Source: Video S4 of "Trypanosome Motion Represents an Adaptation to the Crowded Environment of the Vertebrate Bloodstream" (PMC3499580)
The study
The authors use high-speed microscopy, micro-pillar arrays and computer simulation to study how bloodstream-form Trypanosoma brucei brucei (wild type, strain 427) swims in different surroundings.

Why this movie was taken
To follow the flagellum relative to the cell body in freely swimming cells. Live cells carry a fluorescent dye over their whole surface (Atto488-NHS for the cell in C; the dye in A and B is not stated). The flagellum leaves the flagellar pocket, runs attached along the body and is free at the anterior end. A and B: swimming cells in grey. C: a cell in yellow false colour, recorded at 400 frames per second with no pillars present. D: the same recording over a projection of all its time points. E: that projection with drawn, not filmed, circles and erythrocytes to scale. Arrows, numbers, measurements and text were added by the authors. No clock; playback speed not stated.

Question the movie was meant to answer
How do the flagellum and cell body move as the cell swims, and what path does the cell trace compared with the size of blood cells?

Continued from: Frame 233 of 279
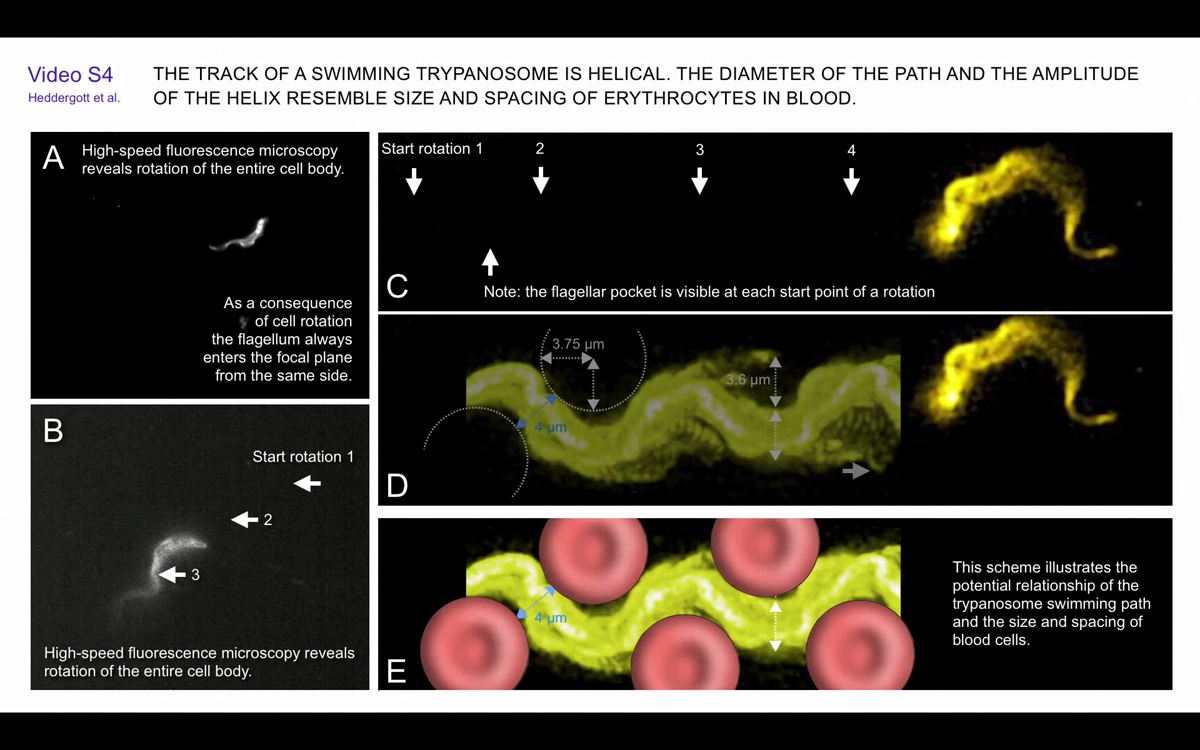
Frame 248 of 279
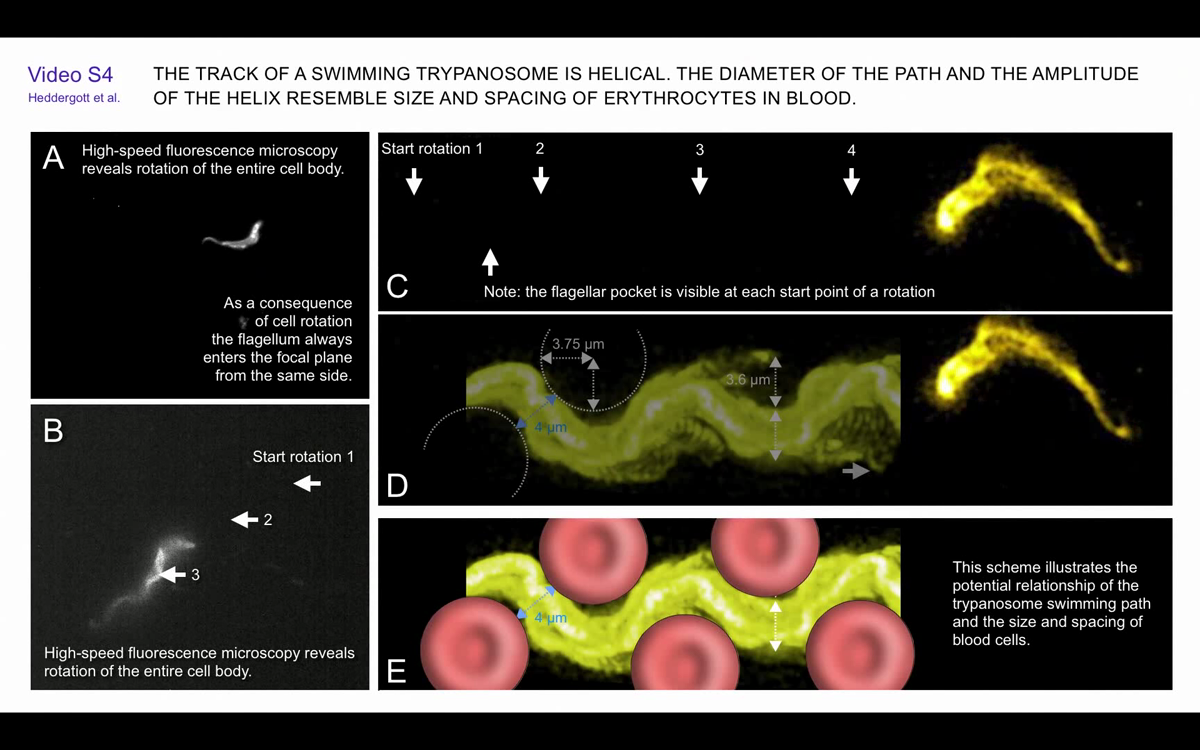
The parasite resets its flagellum for another bend while its forward progress almost stops. In C the posterior stays in the trough, rising only about 1 µm, and the body crest slips rearward by 1–2 µm. The flagellum completes roughly one beat here, against an average advance of about 2 µm per beat earlier, so this beat yields unusually little progress. Speed normally varies within a beat: in this study's Video S8 another cell also briefly stops or moves back. A change of focus at the hazy rear could exaggerate the pause.

The free flagellum's forward hook unbends, its tip swings down into a faint blur, then reappears as the end of a nearly straight taper and starts to curl forward. The same blur, taper and curl occurred before mark 3, so this phase of beat and rotation repeats. The hazy stretch of anterior also sharpens, consistent with that part returning to focus.

The probable pocket condenses from haze into a compact spot with little posterior travel, so turning or tilting nearly in place can restore it.

In B the anterior, still gently waved, extends farther beyond mark 3.

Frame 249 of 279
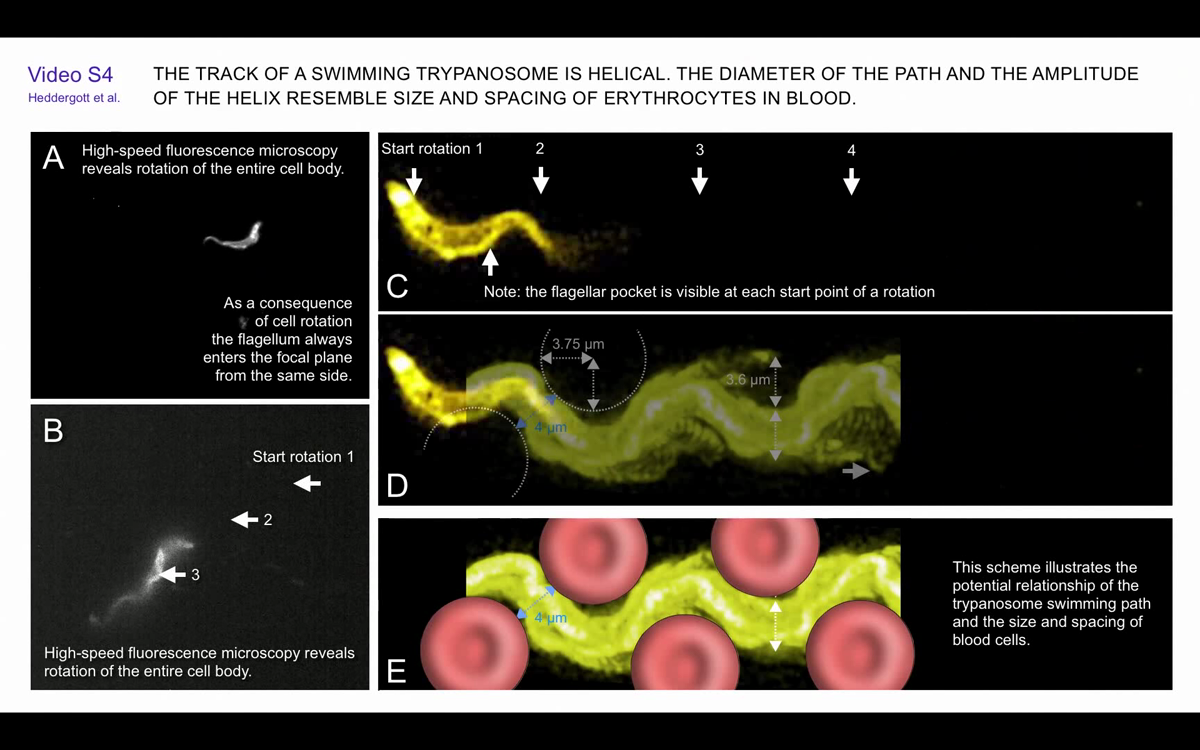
The parasite has not swum back or reversed its beat: C and D have returned to the starting pose of the same recording, with the posterior at mark 1 and the anterior fading out of focus. From here the swimming in C and D is a replay, so any pocket fade or tip hook that recurs is not a new cycle and adds no independent support for rotation. The cells in A and B show no clear change.

Setting the two poses side by side does help. The cell starts with its rear high and a trough in the body behind the thin anterior; it ended with its rear in a trough and a crest in the body, about 39 µm further on by the drawn scale. It therefore probably stopped partway through its fourth cycle, the first three being those from marks 1 to 4. The pocket region is bright in both poses, so its brightness alone cannot define rotation phase.

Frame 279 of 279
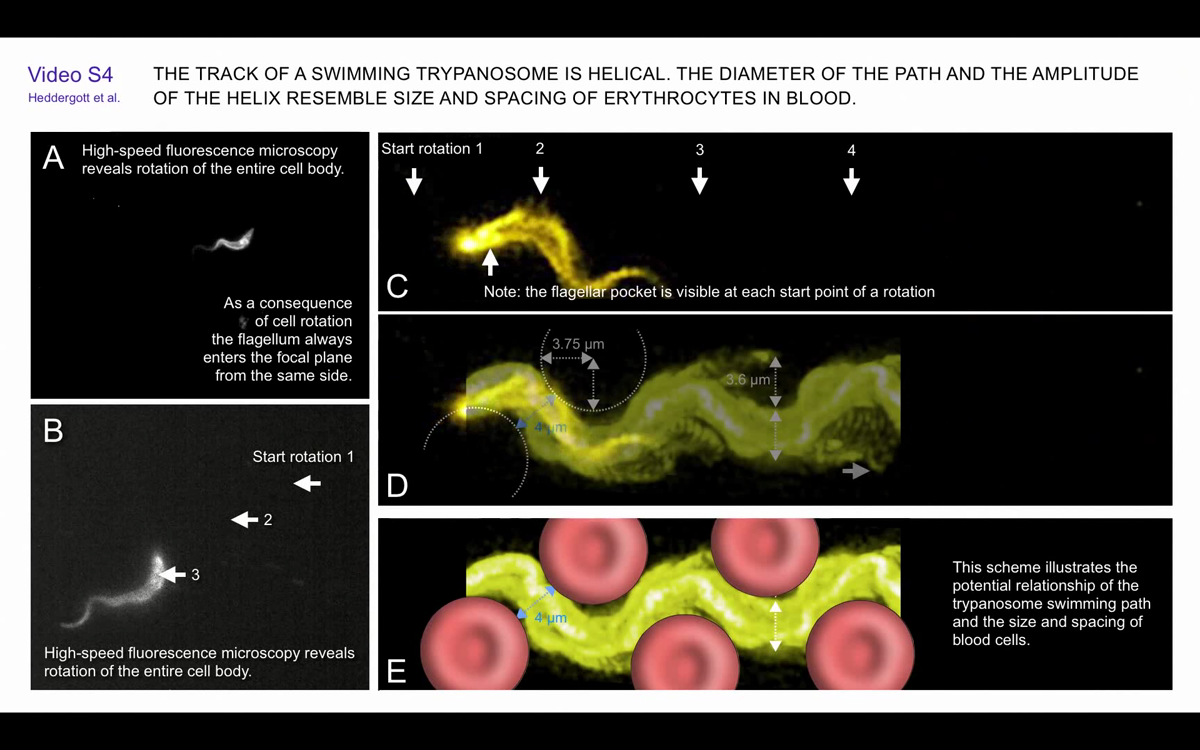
The parasite in B, whose footage continues, supplies the new evidence: it sheds the bend at its rear and brings its posterior to the authors' third rotation mark. The hooked, diffuse rear draws in along the body's path and ends as a brighter, more compact patch, probably including the pocket. Its anterior meanwhile straightens, then curls at the tip. This resembles C's cell, supporting rotation coupled to swimming, but B shows neither handedness nor scale.

C and D replay the first cycle. The small anterior arch shifts rearward and flattens before a broad body crest forms near mark 2, while the unfocused tip returns pointing downward and curls forward. The pocket blurs, then condenses as the rear settles low, consistent with rotation or tilt but not independent support.

C's track is therefore roughly helical with erythrocyte-scale curves. With no blood cells filmed, E's fit remains a size comparison, not evidence that cells guide the path.

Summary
The bloodstream trypanosome swims with its flagellar tip leading. Two motions overlap. Fast bends arise in the free anterior flagellum, run rearward and shrink as they reach the thick body. Slower, larger body bends stay almost fixed in space while the cell threads through them like a corkscrew, shedding full bends at the rear by frames 106 and 163. In C, real swimming runs from frame 1 to 248; the loop then restarts. No clock is shown and images are repeated, so frames are the only timing. The probable pocket reached mark 2 at about frame 52, mark 3 at 128 and mark 4 between 194 and 198, and the posterior travelled about 39 µm by the drawn scale. The flagellum beat about six times between marks 2 and 3 and six between 3 and 4, roughly 2 µm of advance per beat. Progress nearly stopped between frames 233 and 248. The pocket region repeatedly blurred in troughs and sharpened again, and the tip repeatedly left and re-entered focus. B's cell behaved similarly, its rear reaching mark 3 by frame 279.

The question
The movie answers this partly. Flagellum-first swimming with rearward-moving beats is clear (frames 36–128 and 163–233). Whole-cell rotation, about once per track wavelength and once per several beats, is well supported: the same tapered rear with the pocket just inside recurs at marks 2, 3 and 4, the pocket blurs once in every trough (near frames 16, 91, 154 and 226), and the brighter body margin, probably the attached flagellum, switches sides each half cycle. Published mean rates imply similar values, seven or eight beats and 10 µm per turn (PMC12136433). However, one focal plane cannot fully exclude regular tilting, and handedness is unresolved. The path is a fairly regular wave in projection, about 9–11.5 µm between marks; calling it helical relies on the focus and margin changes. Its curves match the authors' 3.75 µm circles, but E's erythrocytes are drawn, so interaction with blood cells is untested.

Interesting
1. The flagellar wave slips, but the body helix hardly does. Beats run rearward along the anterior four to five times faster than the cell advances, yet the large body bends stay in place. The cell probably turns once for each body pitch it advances, as a corkscrew would. I am confident of the pattern, less of the cause. Measuring beats and micrometres per turn at known viscosities would show whether this match is general.

2. Beats lose about half their sideways amplitude between the anterior and the mid-body. The body probably damps them by its stiffness, as a recent model also finds (PMC12136433). Confidence is moderate, because rotation also alters projected size. Three-dimensional curvature maps would test this, ideally after mild weakening of the flagellum attachment or the subpellicular microtubules.

3. The brighter margin always lies on the outside of the body bend and changes sides once per half cycle. If it is the attached flagellum, it marks rotation independently of the pocket, and places the flagellum on the outer side of the helix. Confidence is low to moderate, since a bent edge might look brighter anyway. Multi-plane high-speed imaging with separate pocket and flagellum labels could test it and give handedness.

